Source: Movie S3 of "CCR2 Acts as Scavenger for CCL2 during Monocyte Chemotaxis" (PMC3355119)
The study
The authors film primary, untransfected human monocytes, freshly isolated from the blood of healthy volunteers, exposed to a fluorescent version of the chemokine CCL2, and ask what happens to the chemokine and to the responsiveness of its receptor CCR2 during chemotaxis. Cells lie on glass-bottom dishes coated with poly-D-lysine and thin Matrigel.

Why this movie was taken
It tests interrupting the stimulus. A micropipette dispenses 100 nM CCL2-mCherry at constant pressure; it is removed after 15 min and later put back (caption: "reinserted after 30 min"; whether this means 30 min on the clock or 30 min after removal is unclear). Single panel: DIC image (grey) overlaid with mCherry fluorescence (red), which reports the tagged chemokine, not the receptor itself. Confocal microscope, 63× objective, 37 °C. The caption gives 5 s between frames, but many file frames seem to be duplicates; use the printed clock (mm:ss), 00:00 to 51:42. Scale bar 25 µm.

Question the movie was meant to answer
How do cell shape, cell movement and the red signal behave while the chemokine source is present, absent and present again?

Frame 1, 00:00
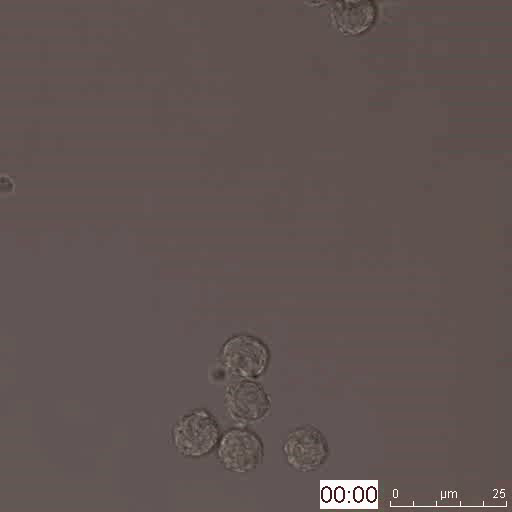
These are resting human monocytes, blood cells that leave the circulation for inflamed tissue by following CCL2. CCL2 binds CCR2, a G protein-coupled receptor. In leukocytes generally, Gi signalling downstream of such receptors drives Rac-dependent actin assembly at the side facing the source, while RhoA and myosin II contract the rear. PI3K often contributes, but monocytes given the PI3K inhibitor wortmannin in another movie of this study still polarise and take up CCL2, so it seems dispensable here. Bound CCR2 is also known to be internalised with its ligand, so a cell can carry chemokine inside and may lose surface receptor as it migrates. CCL2-mCherry makes the ligand half of that process visible; CCR2 itself is unlabelled. Removing and returning the pipette asks whether polarity and movement need continuous stimulation, what becomes of chemokine already taken up, and whether the cells can respond again.

At the start the cells appear unpolarised. Five lie in a loose group, with another at the edge of the field, all nearly round and about 10 µm across, with no lamellipodium or trailing uropod, as expected if cortical tension is balanced all round. No mCherry rim or puncta stand out on them, so there is no visible sign of binding or uptake yet. The pipette and a gradient cannot be made out, so the direction of the source is still unknown. The round shape probably also reflects recent plating and weak spreading.

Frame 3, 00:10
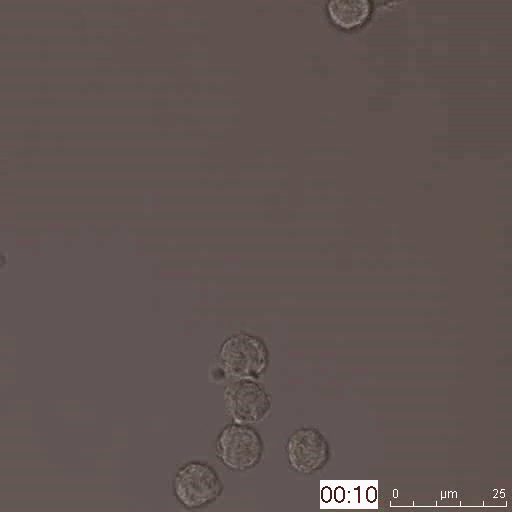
The monocytes are still unpolarised, and the one large movement is probably passive: a loosely attached cell carried by flow in the medium. The outermost cell on the left of the group slides past its neighbour and ends about 11 µm away within 10 s. That is roughly 1 µm/s, about tenfold or more faster than typical leukocyte crawling, and it stays round, with no lamellipodium or uropod. A small particle outside the group drifts the same way, which supports flow, perhaps from pipette pressure or handling.

The three cells in the column keep their contacts and barely shift, so they are held better, by the substrate or each other. This is not whole-field drift, since the cell at the far edge moves slightly the opposite way. The weak spreading noted earlier now looks like weak adhesion too, in at least one cell; in other work, chemokine signalling strengthens integrin adhesion. No mCherry rim or puncta are visible, so nothing here indicates a CCL2 response.

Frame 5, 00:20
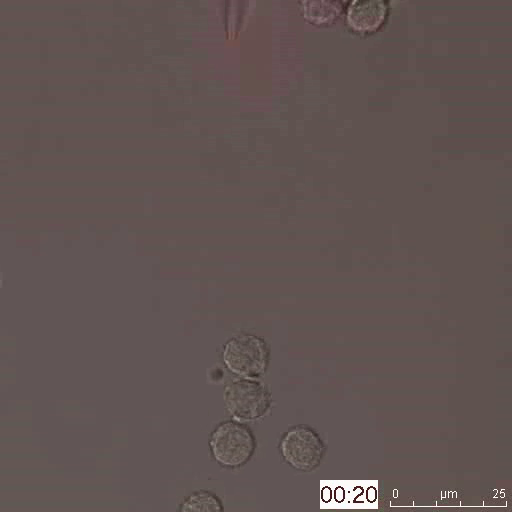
The monocytes now have a chemokine source. By 00:15 the pipette tip is in the field and a short CCL2-mCherry plume spreads toward the group, visible for about 15 µm before fading. The nearest cell of the column lies roughly 65 µm from the tip. A protein this size should diffuse that far in some tens of seconds, so these cells may soon sense low-nanomolar or weaker CCL2, below what the camera shows.

Two cells at the field edge beside the pipette, one just arrived, already carry mCherry signal. Ligand binding to surface CCR2 could be this fast, whereas much internalisation is unlikely within seconds. The blurred signal cannot separate rim from interior, and fluorescent medium or a leaky cell could also explain it.

The column cells remain round and unlabelled. The loose cell slides another 6 µm or so away from the source, still round, which fits passive flow rather than chemotaxis.

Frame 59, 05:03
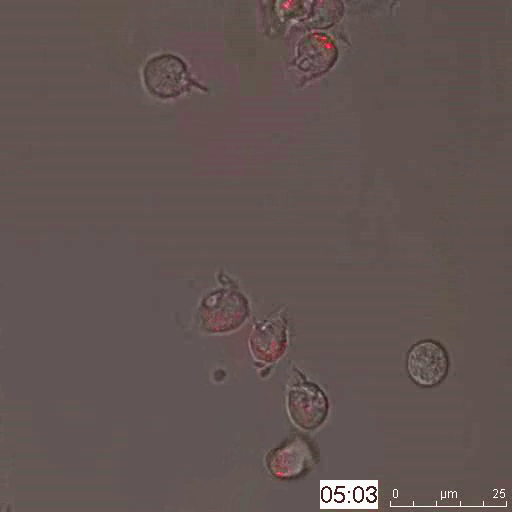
The monocytes have converted the CCL2 signal into polarity and crawling. Their shape responded first: group cells put out short spikes all round by 00:31-00:36, about 20 s after the source appeared and before mCherry was clear on most of them, so a few occupied receptors may be enough to start actin assembly. CCL2-mCherry marked their rims by about 00:47, puncta followed by about 02:21, and ruffles facing the source by 03:29. This order fits CCL2 binding surface CCR2, then endocytosis of the complexes, while Gi-Rac signalling probably turns undirected protrusion up the gradient.

The two leading cells then advanced about 8 µm in 90 s (roughly 5 µm/min), fast crawling. Their puncta lie mostly behind the protrusive front, and the cells beside the source also carry bright signal opposite their protrusions. Rearward transport of endosomes could explain this, or simply their exclusion from the thin, actin-rich front. The rearmost cell first moved sideways and backward, so guidance is uneven.

A cell near the plume extends a process toward it with little mCherry, perhaps having few receptors. A round newcomer, swept in at about 0.8 µm/s, remains unlabelled. The tip leaves the field between 04:58 and 05:03 while plume fluorescence lingers, so the source has been moved and stimulation may be about to fall.

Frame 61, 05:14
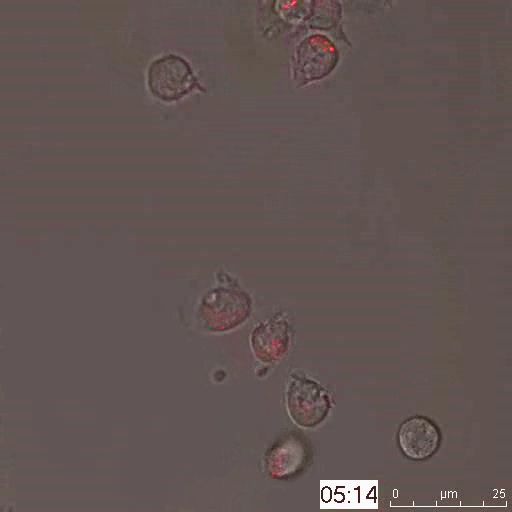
The monocytes keep their polarity and their internal CCL2-mCherry while the chemokine outside them disappears. The diffuse plume weakens by 05:09 and is back to its starting level by 05:14, so with the tip out of the field the source has most likely been moved away, though CCL2 below detection may persist. This is earlier than the stated 15 min withdrawal.

The weakly labelled cell near the plume draws its body about 1 µm toward its process, whose tip hardly moves. An attached tip with actomyosin pulling behind it would explain this. In the third group cell the thin front process shortens while a small projection appears on its flank, so protrusion is being redistributed, possibly ordinary front turnover rather than a response to CCL2 loss. The second cell's puncta gather into a tighter rear cluster, probably endosomes moving or merging.

The unlabelled round cell slides 16 µm away from the source (about 1.5 µm/s), again passive flow, which could also disperse the plume.

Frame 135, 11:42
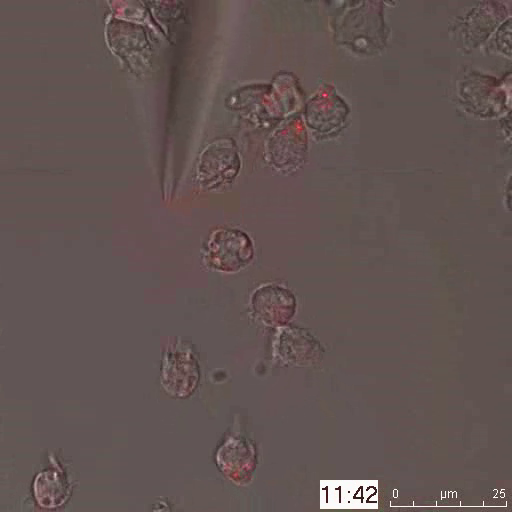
The monocytes lose polarity without external CCL2 and start to regain it within seconds of the source's return, so polarity needs ongoing surface signalling. Fronts shrink between about 05:30 and 05:51, and most cells then stay round and nearly still until 08:44; the polarity I noted at 05:14 was short-lived. Falling Gi-Rac input probably lets cortical tension even out again. CCL2-mCherry puncta persist, dimming somewhat, and in several rounded cells remain clustered about 2 µm off centre, in the leading cells on the side away from the source. Internalised ligand thus does not sustain a front, and rounding does not by itself disperse it.

The tip and plume are back at 08:49-08:54; spikes appear by 08:59-09:04 and ruffles toward the source by about 09:20. The weakly labelled cell crawls about 7 µm/min and turns as the tip advances; the leading group cell reaches 5-6 µm/min. Enough CCR2 must therefore remain, or have recycled, at the surface. Puncta again sit mainly rearward in several cells.

By 11:42 the leading cell has slowed and rounded, with large vacuole-like compartments partly edged by mCherry, perhaps macropinosomes; near-saturated receptors might blur its gradient. A round newcomer becomes labelled and polarises. This early interruption does not match the captioned 15 min removal and may be repositioning.

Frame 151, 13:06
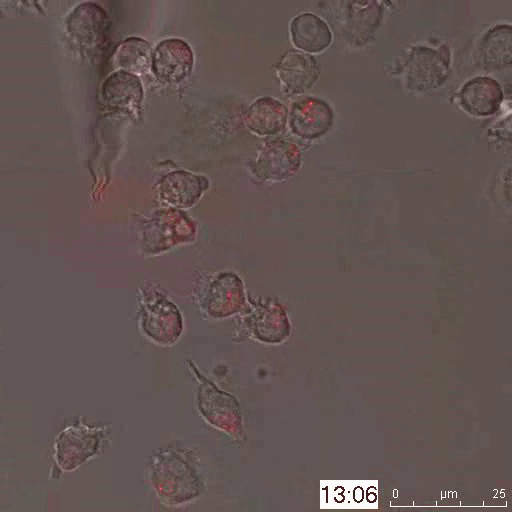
The monocytes are now re-aiming and converging on a moving source, so their polarity stays steerable while they carry internal CCL2. The tip shifts about 15 µm sideways, and cells below and beside it mostly advance 8-12 µm in 84 s. Cells by the shaft crawl the opposite way, down toward the opening; this convergence, with fixed debris as reference, rules out drift or flow. The lowest of the earlier cells swings its long thin front toward the new tip position.

The leading cell repolarises, going from about 5 to over 12 µm/min after 12:24. Its slow, rounded state at 11:42 was thus a pause, and its persistent vacuole-like compartments do not block crawling. Saturated receptors regaining a readable gradient as the tip moved away could explain this, but so could ordinary front turnover.

CCL2-mCherry puncta again collect mostly away from the source, at the rear of several cells. The weakly labelled cell crawls about as fast as others, so heavy ligand accumulation is not required for migration. One round newcomer begins ruffling, while its neighbour stays smooth.

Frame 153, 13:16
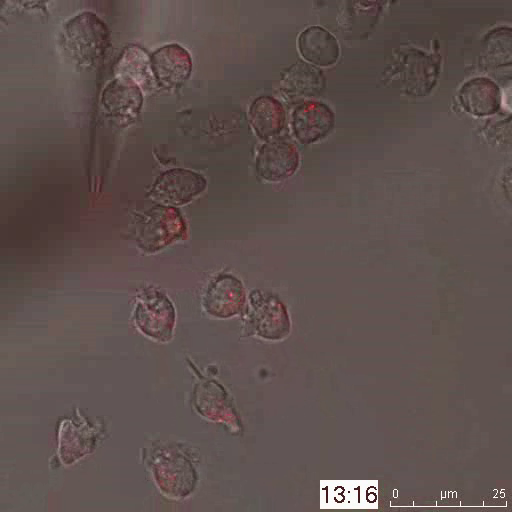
The monocytes continue converging on the source, and the lowest elongated one shows the mechanics of crawling. Its thin front process stays nearly anchored while the body advances about 2 µm and the rear is drawn into a narrow tail. Front adhesion with rear actomyosin contraction could produce this. CCL2-mCherry puncta lie near the tail's base, again away from the source. A particle by the process moves toward it while another stays put, so the cell may be pulling it.

The vacuole-bearing leader also advances about 2 µm, keeping its roughly 12 µm/min pace, and cells along the shaft move 1-2 µm toward the opening. The response is uneven: the middle pair barely advances, and one farther cell looks smoother, having lost its ruffles, though a focus change could contribute. The smooth neighbour slides about 3 µm, probably passively.

The visible plume is weaker by 13:16, but shading complicates that reading and the tip remains, so withdrawal has not been shown.

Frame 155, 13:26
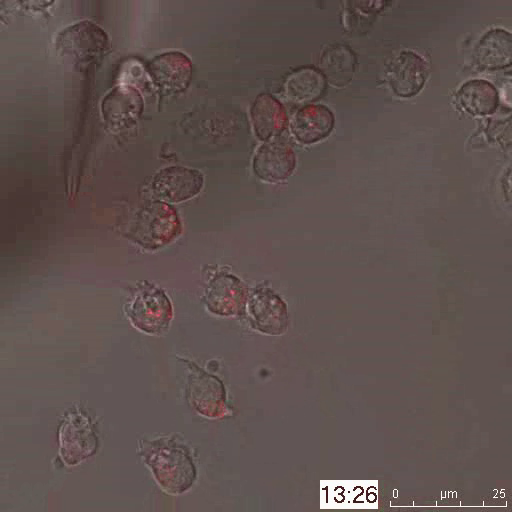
The monocytes keep tracking the source as its opening shifts another 5 µm or so away between 13:21 and 13:26, and rear retraction now does much of the moving. In the lowest elongated cell the tail shortens and its end is pulled in about 4 µm while the body advances roughly 2 µm, which fits release of rear adhesions under myosin II contraction. Its thin front process is no longer anchored: the tip swings about 2 µm toward the source. CCL2-mCherry puncta stay compacted at the rear.

The leader extends a thin, broad front about 3 µm toward the opening, but its rear, still holding vacuoles and puncta, advances only about 1 µm, so here protrusion leads. A cell about 70 µm away loses a rear projection and shifts about 2 µm sourceward, suggesting that it too senses CCL2. The middle pair ruffles but gains little ground. The smooth round cell slides about 6 µm, probably passively.

A weak plume persists, so stimulation continues.

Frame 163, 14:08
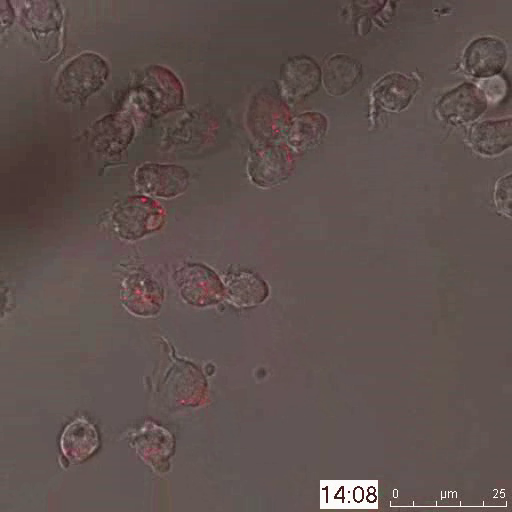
The monocytes are now deciding what to do without their source: the pipette tip, still in place at 13:53, is out of the field by 13:58. This is probably the captioned withdrawal, about a minute early. The haze where the tip stood has faded by more than half but is not gone at 14:08, so residual CCL2 may still bias Gi-Rac signalling.

Most cells had kept converging. The middle pair, slow in my last two notes, gained roughly 6 µm over 42 s while staying in contact; the shaft-side cells moved 5-7 µm toward the opening, and a cell near the far side, spiky and elongated, gained about 4-5 µm.

The leader's broad, curled front shrinks to short spikes as the tip goes, perhaps early loss of actin drive, though ordinary front turnover fits. Its rear vacuole, rimmed by mCherry, remains, which suggests ligand on a large endosomal membrane. The lowest elongated cell keeps its front process, with puncta rearward. One distant cell was already rounding by 13:47, so rounding is not solely a withdrawal effect.

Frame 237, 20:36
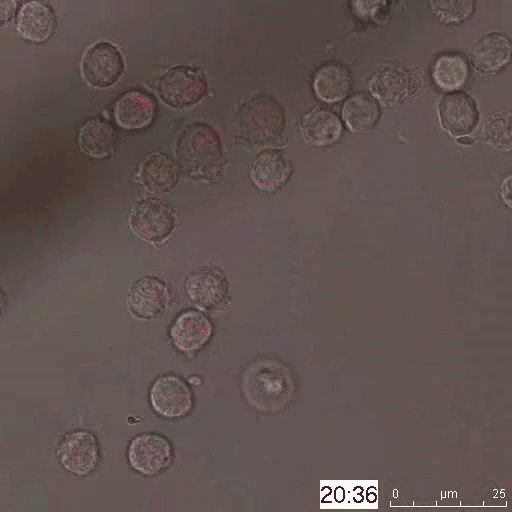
The monocytes have returned to an unpolarised, nearly stationary state, confirming that the loss of the tip noted at 14:08 acted as withdrawal. The haze is gone by about 14:45 and most cells are round by 15:11. The lowest elongated cell has lost its long front and tail, and the leader's large vacuole is no longer obvious. Labelled cells then shift only about 2-5 µm in 6 min, far below their chemotactic speed. Falling Gi-Rac input probably lets cortical tension even out, as in the first interruption. Small, undirected ruffles persist, so the actin machinery is still active.

Internal CCL2-mCherry again outlasts polarity without sustaining it, but it fades steadily: the area of bright puncta halves within about 80 s of the tip's loss and is near a tenth by 20:36. The leader's rear cluster spreads through its body within a few minutes, whereas the formerly elongated cell's puncta fade while still on one side. Endosome dispersal, degradation or ligand release could explain the fading, as could bleaching or focus.

The middle pair's outer cell appears to lift out of focus and swing around its neighbour, suggesting weak substrate adhesion. It ends with distinct puncta, though its identity is uncertain.

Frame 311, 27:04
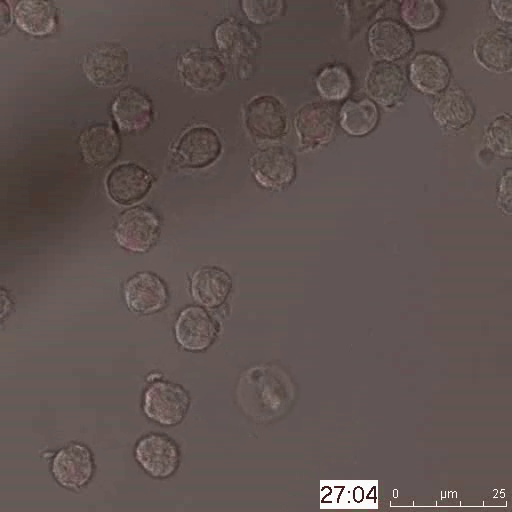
The monocytes remain in their unstimulated state, restless but without shared direction, about 13 min after the source left. Most stay round. The lower cells end only about 2-3 µm from where they began, and the cell above the two-cell column shifts about 6 µm, roughly 1 µm/min net and far below chemotactic speed. Small ruffles and blebs appear on various sides, so basal actin and cortical activity continues, but without a gradient nothing seems to align it.

One upper cell shows this best. It rounds up, spreads around 24:53 with projections at both ends, then by 27:04 contracts to a compact body with a short tail, having gained almost no ground. Competing protrusions that cancel each other could explain this.

CCL2-mCherry dims further. Puncta distinct at 20:36 become mostly faint patches, though some persist. Lysosomal degradation or release would fit, but bleaching and focus cannot be excluded. Whether responsive CCR2 is back at the surface remains untested.

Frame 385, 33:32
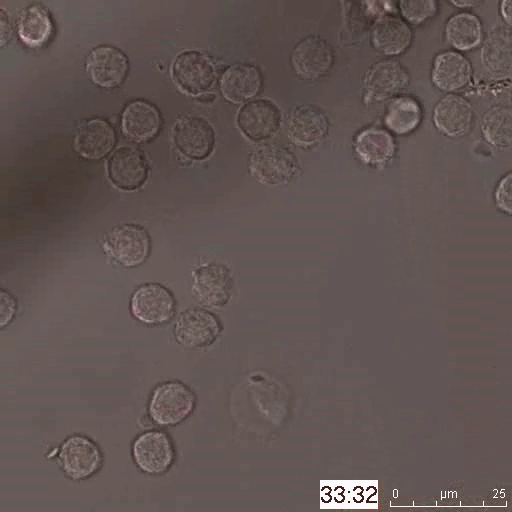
The monocytes remain unpolarised almost 20 min after losing their source, so they stay in a basal state without visible CCL2. No tip or plume returns by 33:32, which argues against reinsertion at 30 min on the clock; 30 min after withdrawal remains possible.

Most cells stay round. The lower cells shift only about 1-3 µm, the cell above them about 4 µm, and the middle pair hardly moves. An upper cell spreads irregularly around 31:21-32:29 and rounds up again almost in place, so actin can still drive spreading that does not become sustained crawling. Two round cells farther along the group move about 9 µm without a clear front and rear, probably jostled or weakly attached. A cell crossing open ground also looks carried by flow.

CCL2-mCherry is mostly faint, but patches persist in a few cells. One appears as a blurred cell comes into focus, so some of the earlier dimming may reflect focus rather than ligand loss.

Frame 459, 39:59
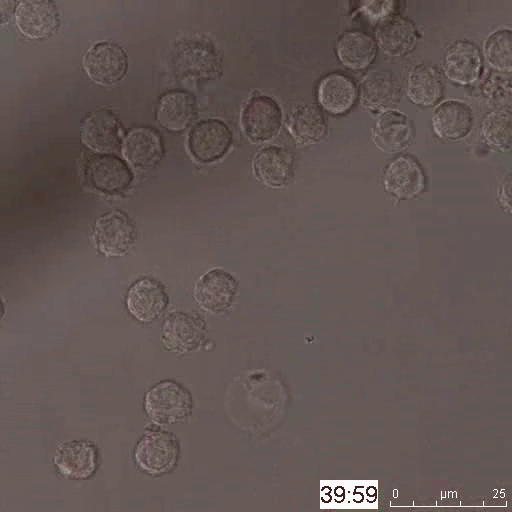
The monocytes stay in their unstimulated, round state about 26 min after the source left, so motility has not recovered without external CCL2. No tip or plume returns by 39:59. Most lower cells shift only 1-4 µm in over 6 min, while small projections appear on different sides, consistent with basal actin activity that nothing aligns.

In the crowded upper group, one cell appears to shift back and forth by several micrometres without a stable front. This suggests jostling of weakly attached cells, as does a round cell that crosses the open ground and disappears. Blurred cells also come into focus, probably settling from above.

CCL2-mCherry is faint in most cells, but one upper cell shows a clear patch from 35:43 onward, probably retained ligand entering the focal plane rather than new uptake. Compact, strongly labelled bodies about 4 µm across pass through, perhaps debris or ligand aggregates, and nearby cells do not visibly orient toward them. Receptor responsiveness is still untested.

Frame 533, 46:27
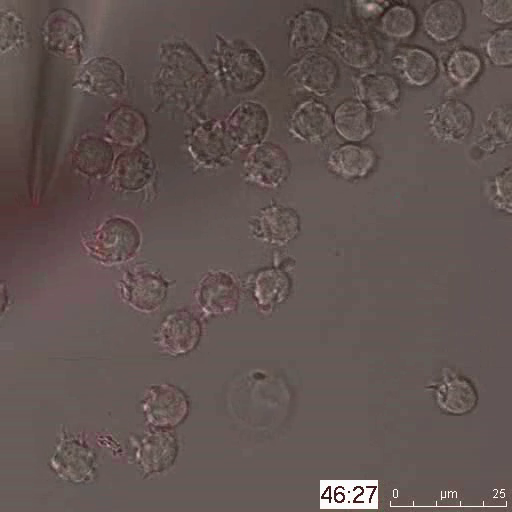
The monocytes respond again to CCL2 about 32 min after losing it, answering the question of responsiveness left open earlier. Until 45:40 most stay round, while several fall into a line across open ground, probably carried passively. The tip and plume are back at 45:45, which fits reinsertion 30 min after removal. Cells near the tip are labelled and spiking at 45:45-45:51, and lower cells some 55 µm away raise spikes all round by 45:56-46:01. This lag of 10-20 s resembles that of the first exposure, so the cells have not become visibly slower to respond.

By 46:27 the cell about 20 µm from the tip has a folded front facing it, with CCL2-mCherry along the folds, and even a newcomer roughly 100 µm away projects sourceward. Elsewhere protrusions are less aligned, and the lower cells have barely moved, so actin assembly precedes crawling here.

Fresh mCherry outlines nearby and some lower cells, suggesting ligand binding at the surface. Long-resident cells therefore probably still have, or have regained, usable surface CCR2; recycling, new synthesis and a never-depleted reserve cannot be separated. Some upper cells remain smooth.

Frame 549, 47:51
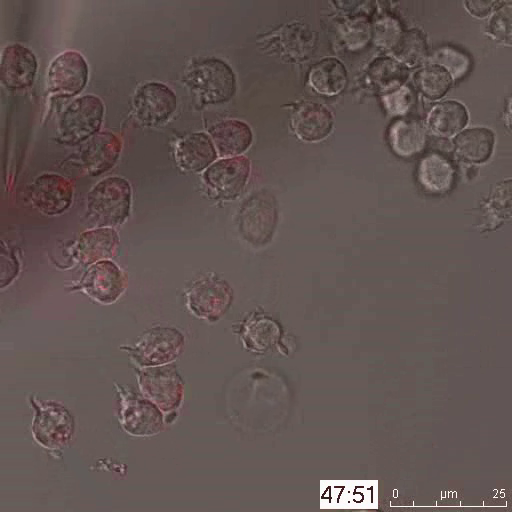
The monocytes have turned their renewed protrusions into directed crawling, so the earlier exposure has not left them unresponsive. In 84 s the cells nearest the tip advance about 8-12 µm, two of the lower cells gain about 8 µm toward the source, and cells by the shaft descend a similar distance toward the opening. This convergence, at about 5-9 µm/min, matches the earlier speeds and argues against flow. Enough usable CCR2 must therefore be at the surface to restart guidance.

CCL2-mCherry is repartitioning as before. It is on the folded front of one cell at 46:43-46:53, then more scattered over the body, while the cell closest to the tip and the lowest cell gather puncta toward their rears. Uptake followed by exclusion from the actin-rich front could explain this. Labelled strands trailing two cells are probably retraction fibres carrying bound ligand.

The response is uneven. The distant newcomer I noted as projecting sourceward slides about 28 µm away in a minute, so it was poorly attached. Several upper cells stay smooth and unlabelled.

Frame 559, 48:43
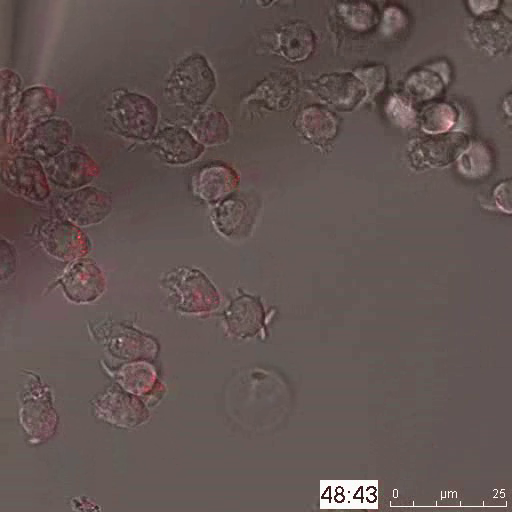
The monocytes now converge tightly on the source, and the late responders join in. In 52 s the cells nearest the tip advance about 5-10 µm (roughly 6-11 µm/min) and pack around the opening as it shifts about 8 µm up the shaft. Cells move toward it from above, beside and below while a blurred ring stays put, which rules out field drift.

CCL2-mCherry sorts rearward again. One mid-column cell goes from diffuse signal to distinct puncta along its rear, and several others, including one in the lower trio, carry bright rear patches. This fits renewed CCR2-mediated uptake, though some signal may be surface ligand swept back. The lowest cell elongates, extending a narrow front sourceward.

The upper cells I noted as smooth and unlabelled were mostly delayed, not unresponsive: by 48:28 some spread or ruffle toward the source. A raised cell about 90 µm away first labels on its source-facing side; overlap with a neighbour then obscures where that ligand goes. Slower arrival of CCL2 or weak substrate contact could explain the delay.

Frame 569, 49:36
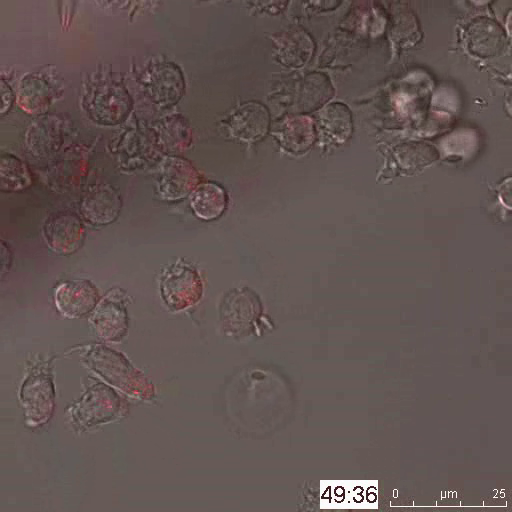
The monocytes are re-aiming after the source jumps about 29 µm: the tip leaves the packed cells and by 49:10 stands above them, with a weak plume. Cells below it grow ruffles and spikes toward the new opening, and several gain 5-9 µm in 53 s. Their fronts can be re-aimed while they hold internal CCL2, probably because fresh surface CCR2-Gi-Rac input redirects actin assembly.

Cells near the old opening instead lose their fronts. Two in the lower column become round and smooth, and a third backs away about 4 µm as its spike disappears. In one, CCL2-mCherry puncta stay at the rear until about 49:25 and dim by about half as it rounds, yet remain about 2 µm off centre, so losing the front does not release the endosomes at once; focus may explain the dimming. In the lower trio, one cell elongates with a long thin front and puncta at its rear.

Farther out, a blurred cell comes into focus about 11 µm away and grows spikes, probably having found a foothold. Others near it extend folded fronts or long processes sourceward.

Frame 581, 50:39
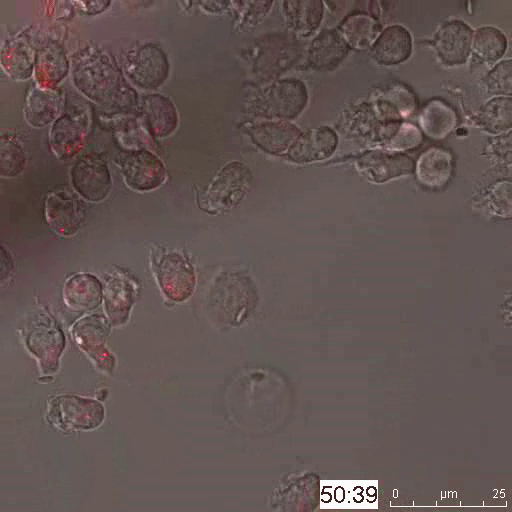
The monocytes finish re-aiming and crawl together toward the displaced source as the opening shifts about 4-5 µm farther. The lower-column cells that rounded at 49:36 advance again by about 4-6 µm, so losing their fronts was a brief reset. In one, CCL2-mCherry puncta lie on its flank around 50:00 and at its rear by 50:39, so ligand placement comes to match the crawling axis only after a delay.

In the lower trio, one cell crawls about 11 µm in 63 s. The elongated one turns its long front into a rounded body with a narrow, puncta-filled rear, probably a uropod narrowed by myosin II. Their third neighbour shifts sideways, and a smooth cell beside them stays round with scattered puncta.

The raised cluster unstacks: cells on its source-facing side spread ruffled fronts, with mCherry brightest opposite, while two behind stay round. One barely labelled cell nearby crawls about 15 µm down the field, not toward the tip, with a curled front. Motility is therefore switched on there but not guided by this source, perhaps because its gradient is shallow or distorted by neighbours.

